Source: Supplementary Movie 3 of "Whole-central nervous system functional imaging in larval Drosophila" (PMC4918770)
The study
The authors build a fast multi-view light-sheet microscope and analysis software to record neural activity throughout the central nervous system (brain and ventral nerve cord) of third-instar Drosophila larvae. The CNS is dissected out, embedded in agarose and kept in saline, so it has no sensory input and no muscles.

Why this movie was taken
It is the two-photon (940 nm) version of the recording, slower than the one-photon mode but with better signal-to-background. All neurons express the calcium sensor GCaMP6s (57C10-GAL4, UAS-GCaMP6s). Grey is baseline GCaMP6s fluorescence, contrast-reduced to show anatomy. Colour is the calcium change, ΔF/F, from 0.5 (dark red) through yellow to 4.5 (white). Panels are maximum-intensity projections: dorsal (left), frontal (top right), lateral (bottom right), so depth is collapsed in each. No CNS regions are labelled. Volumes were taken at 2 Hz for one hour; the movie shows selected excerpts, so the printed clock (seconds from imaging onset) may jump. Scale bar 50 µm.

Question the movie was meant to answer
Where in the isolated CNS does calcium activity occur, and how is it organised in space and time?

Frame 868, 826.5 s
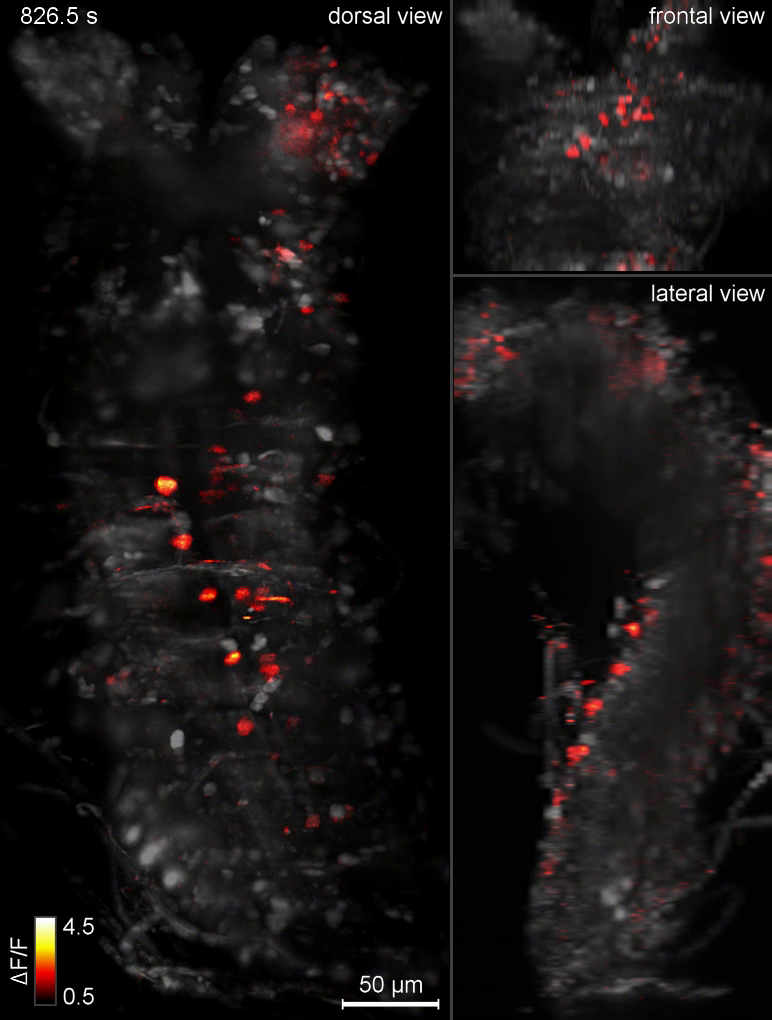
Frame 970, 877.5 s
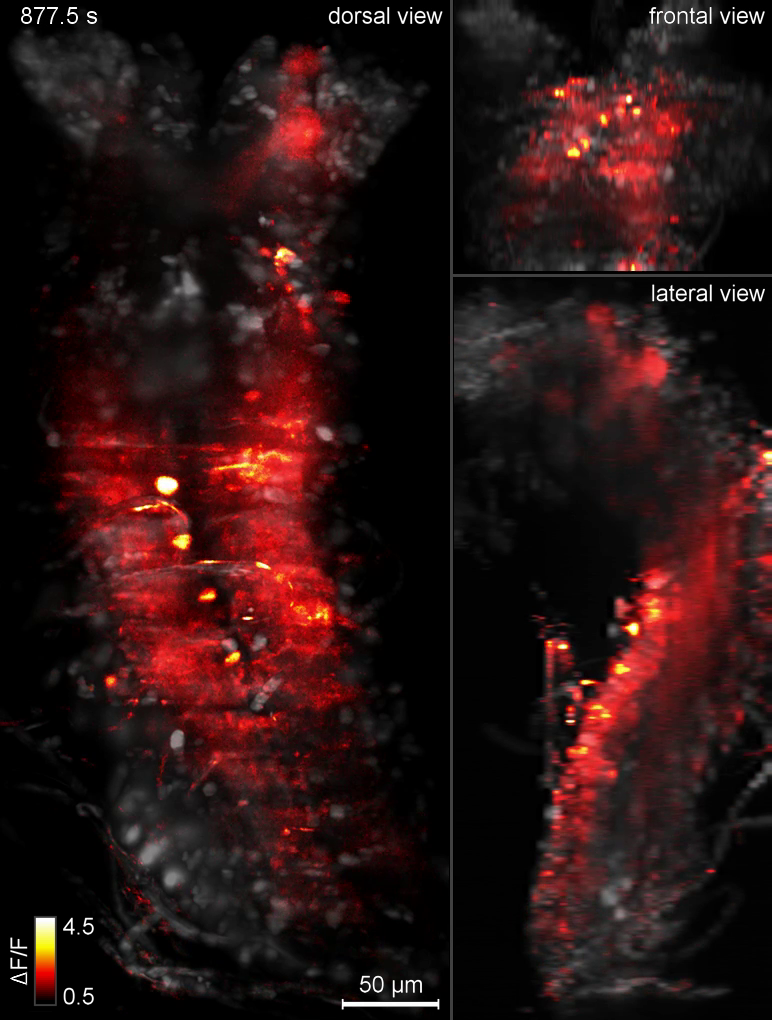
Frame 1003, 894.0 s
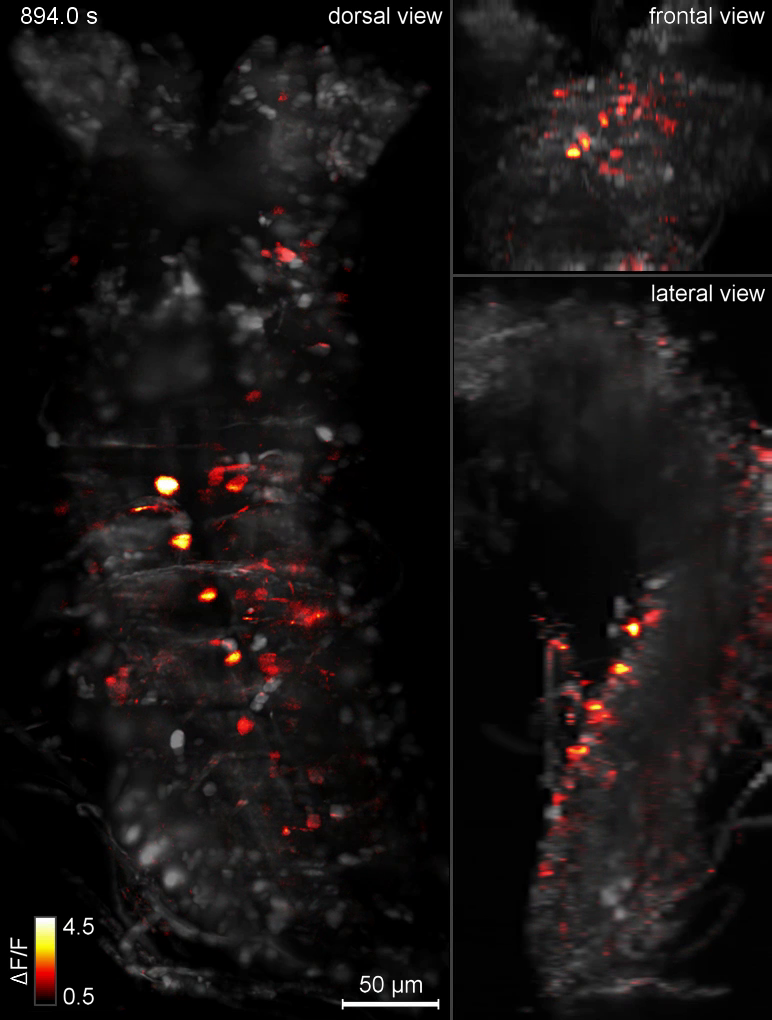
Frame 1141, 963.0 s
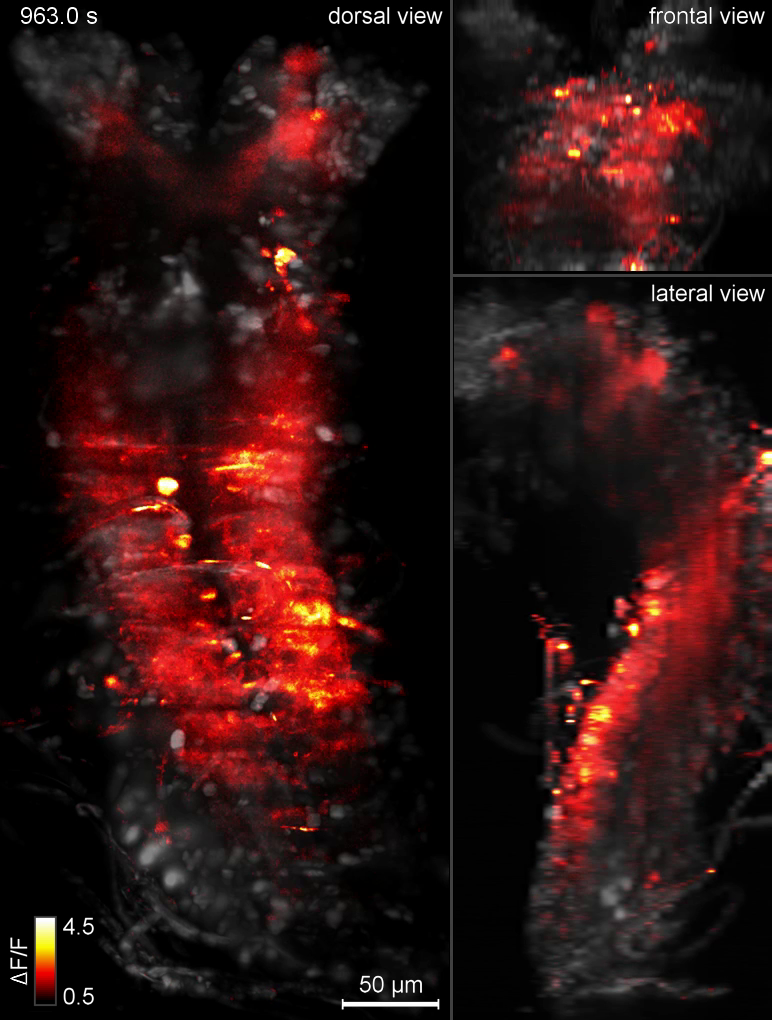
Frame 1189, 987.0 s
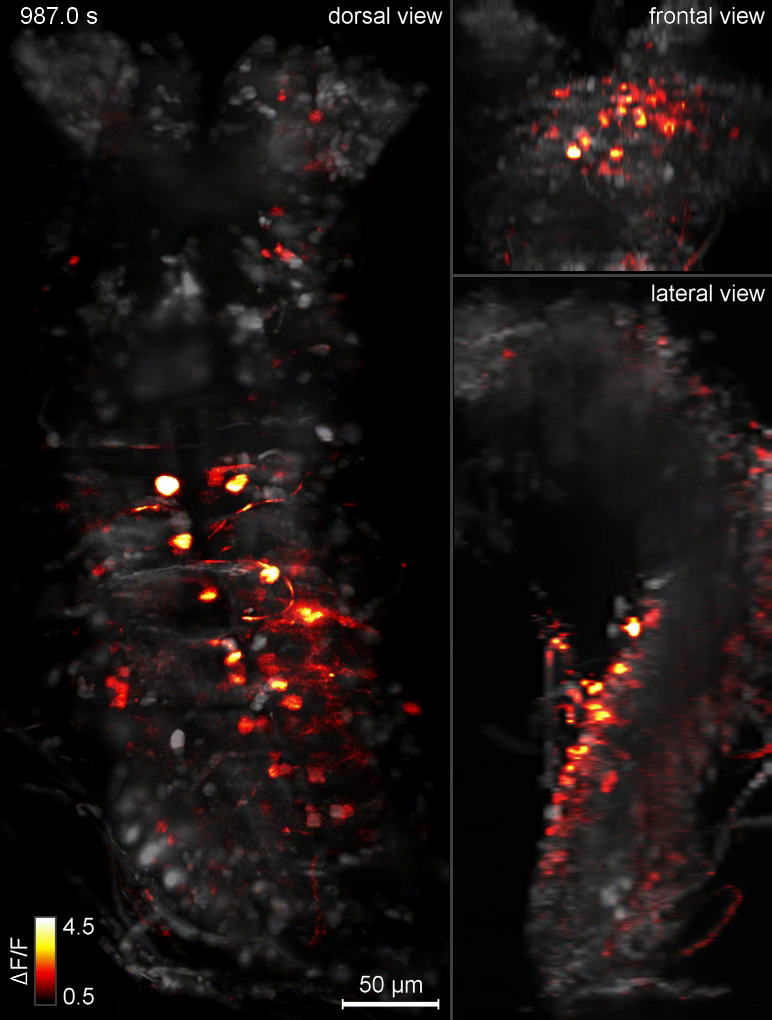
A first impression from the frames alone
A hook-shaped neurite, possibly a single neuron, fires before the network does. Seen: at 865.5 s and 952.5 s almost only this fibre and the short midline neurite are strongly active. At 865.5 s the arc can be followed nearly to the short neurite, so the two, treated separately in the notes, may be one cell. It leads broad neuropil by several seconds in bouts 9 and 10. The short neurite is also already bright at the start of the second bout (203.5 s). Inference: a commissural interneuron that receives or supplies the earliest bout drive, making it a candidate pacemaker or command-like cell. It could instead have a low threshold or an unusually sensitive reporter response.

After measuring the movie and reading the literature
One hook-shaped nerve fibre often fires first
In one isolated fly-larva nervous system, a thin hook-shaped fibre, probably part of one nerve cell, lit up before the nerve cord in 7 of 10 activity bouts shown, but clearly so (over 6 seconds) in only 2, and it stayed on after the last bout.

An isolated larval nervous system falls silent, then erupts in bouts of fictive locomotion. Does one thin fibre announce those bouts, and could it start them? The second part cannot be tested here: nothing was silenced or driven, the unprojected volume is unavailable, and the movie shows selected excerpts from one animal.

The fibre is real. Before the bouts near 866 s and 955 s, a midline arc, its lateral bend and a short neurite are the brightest things in the cord. A separate dF/F panel agrees. Raw fluorescence rises too, with less than a pixel of drift, so neither the sliding baseline nor movement explains it.

The pieces probably belong to one cell. In two bouts their time courses correlate at 0.92 to 0.97, reached by none of 2738 random patches, and their depths change smoothly along the path. Against this, the join between bend and neurite is very dim, and in bouts 4 and 8 the outer arc followed the network. The fibre is superficial and runs beside a bright bundle that continues into a nerve loop, so "commissure" is unproven.

The neurite leads 7 of 10 bouts, including the second, which the first reader counted only through the neurite. Only 2 of 10 leads exceed 6 s, two equal one sampling step, and all three pieces lead together in 5 of 10. Five of nine tested leads survive every threshold. Bouts 1, 6 and 7 start without it. Hook blocks are among the most consistent leaders in the projection, but an SEZ site matches them at 7 of 9 and leads bouts 6 and 7. After the last bout the hook stays bright for 24 s with no new bout; some somata do likewise.

So the fibre's early firing does not precede every bout. I favour an early-recruited member of a small preparatory set over a pacemaker. A sensitive reporter or a modulatory neuron remains possible. The one other animal opened shows no counterpart, though it was imaged with lower contrast.

The paper reports pre-wave activity in regions and cell bodies. Its figure for this animal averages 688 cell bodies around waves, leaving out fibres and bout onsets. I did not open six main figures as images. Related papers I opened place rhythm generation in regions without naming such a cell. Early recruitment before motor output is a known kind of finding. What may be new is this fibre, in this animal.

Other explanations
1. Pacemaker or command neuron (about 8%; untested). For: leads 7 of 10 bouts, nearly alone for up to 12 s. Against: no lead in bouts 1, 6, 7; 24 s tail without a bout; SEZ block equally consistent (7 of 9) and ahead in bouts 6 and 7.
2. Sensitive reporter making a shared weak drive visible here first (about 15%). For: dim baseline, near-saturated display, long tail shared with some somata. Against: a fixed gain should give a lead in every bout, and bouts 6 and 7 lack one.
3. Modulatory or efferent neuron reflecting arousal state (about 12%; identity untested). For: superficial position beside a bright bundle continuing into a nerve loop, slow onset, long tail. Against: bundle and its ends do not follow (r -0.09 to 0.25), a deeper neuropil patch does (r 0.72).
4. Arc and neurite are two co-active cells (about 25%, separate question from 1-3). For: very dim join, outer arc late in bouts 4 and 8 (neuropil overlap could also confuse that reading). Against: correlation and depth match above.
5. Drift, baseline window or splice artefact: under 3%.

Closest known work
Nearest opened: PMC4918770 (source, opened in passages). Same recording, reports regions and somata active before waves. Left as new: a fibre ahead of whole bouts in this one animal.
PMC4637366 (opened in passages): isolated larval CNS, backward waves start in thorax, SOG needed for asymmetry; no single early interneuron in the passages read.
PMC9018013 (opened in passages): anterior and posterior rhythm-generating modules; regional, no identified leading cell in the passages read.
Not opened, search openings only: PMC6097840 (MDN brain command neurons for backward crawling), PMC12463391 (segmental Wave command-like neurons), PMC1933254 and PMC2268740 (peptidergic and aminergic maps where the hook's shape could be sought), PMC3525839 (zebrafish pacemaker IC cells). Shape was not compared with any of them.

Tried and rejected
Rejected: baseline-window artefact, drift and duplicate frames; whole bright bundle active; hook as sole early element, since SEZ and anterior sites are early too; lead before every bout.
Results against my reading: no lead in bouts 1, 6, 7; outer arc late in bouts 4 and 8; bouts 4, 5 lose the neurite's lead at strict thresholds; one lax setting makes bout 6 a 7.5-9 s lead and bout 10 a 24-25.5 s lead, so lead size depends on threshold (frames 565-568 show no hook); dim join; anterior and SEZ sites also correlate with the neurite, r 0.64-0.75; tail shared with other cells.
Movie 1: first ranking mixed within-bout peaks with true onsets; redone on clean onsets, best 3 of 7.
Firing alone in mid-quiet: none found; quiet-frame activity sits before bouts or in tails, but excerpts were chosen by the authors. First random-patch null failed, redone.

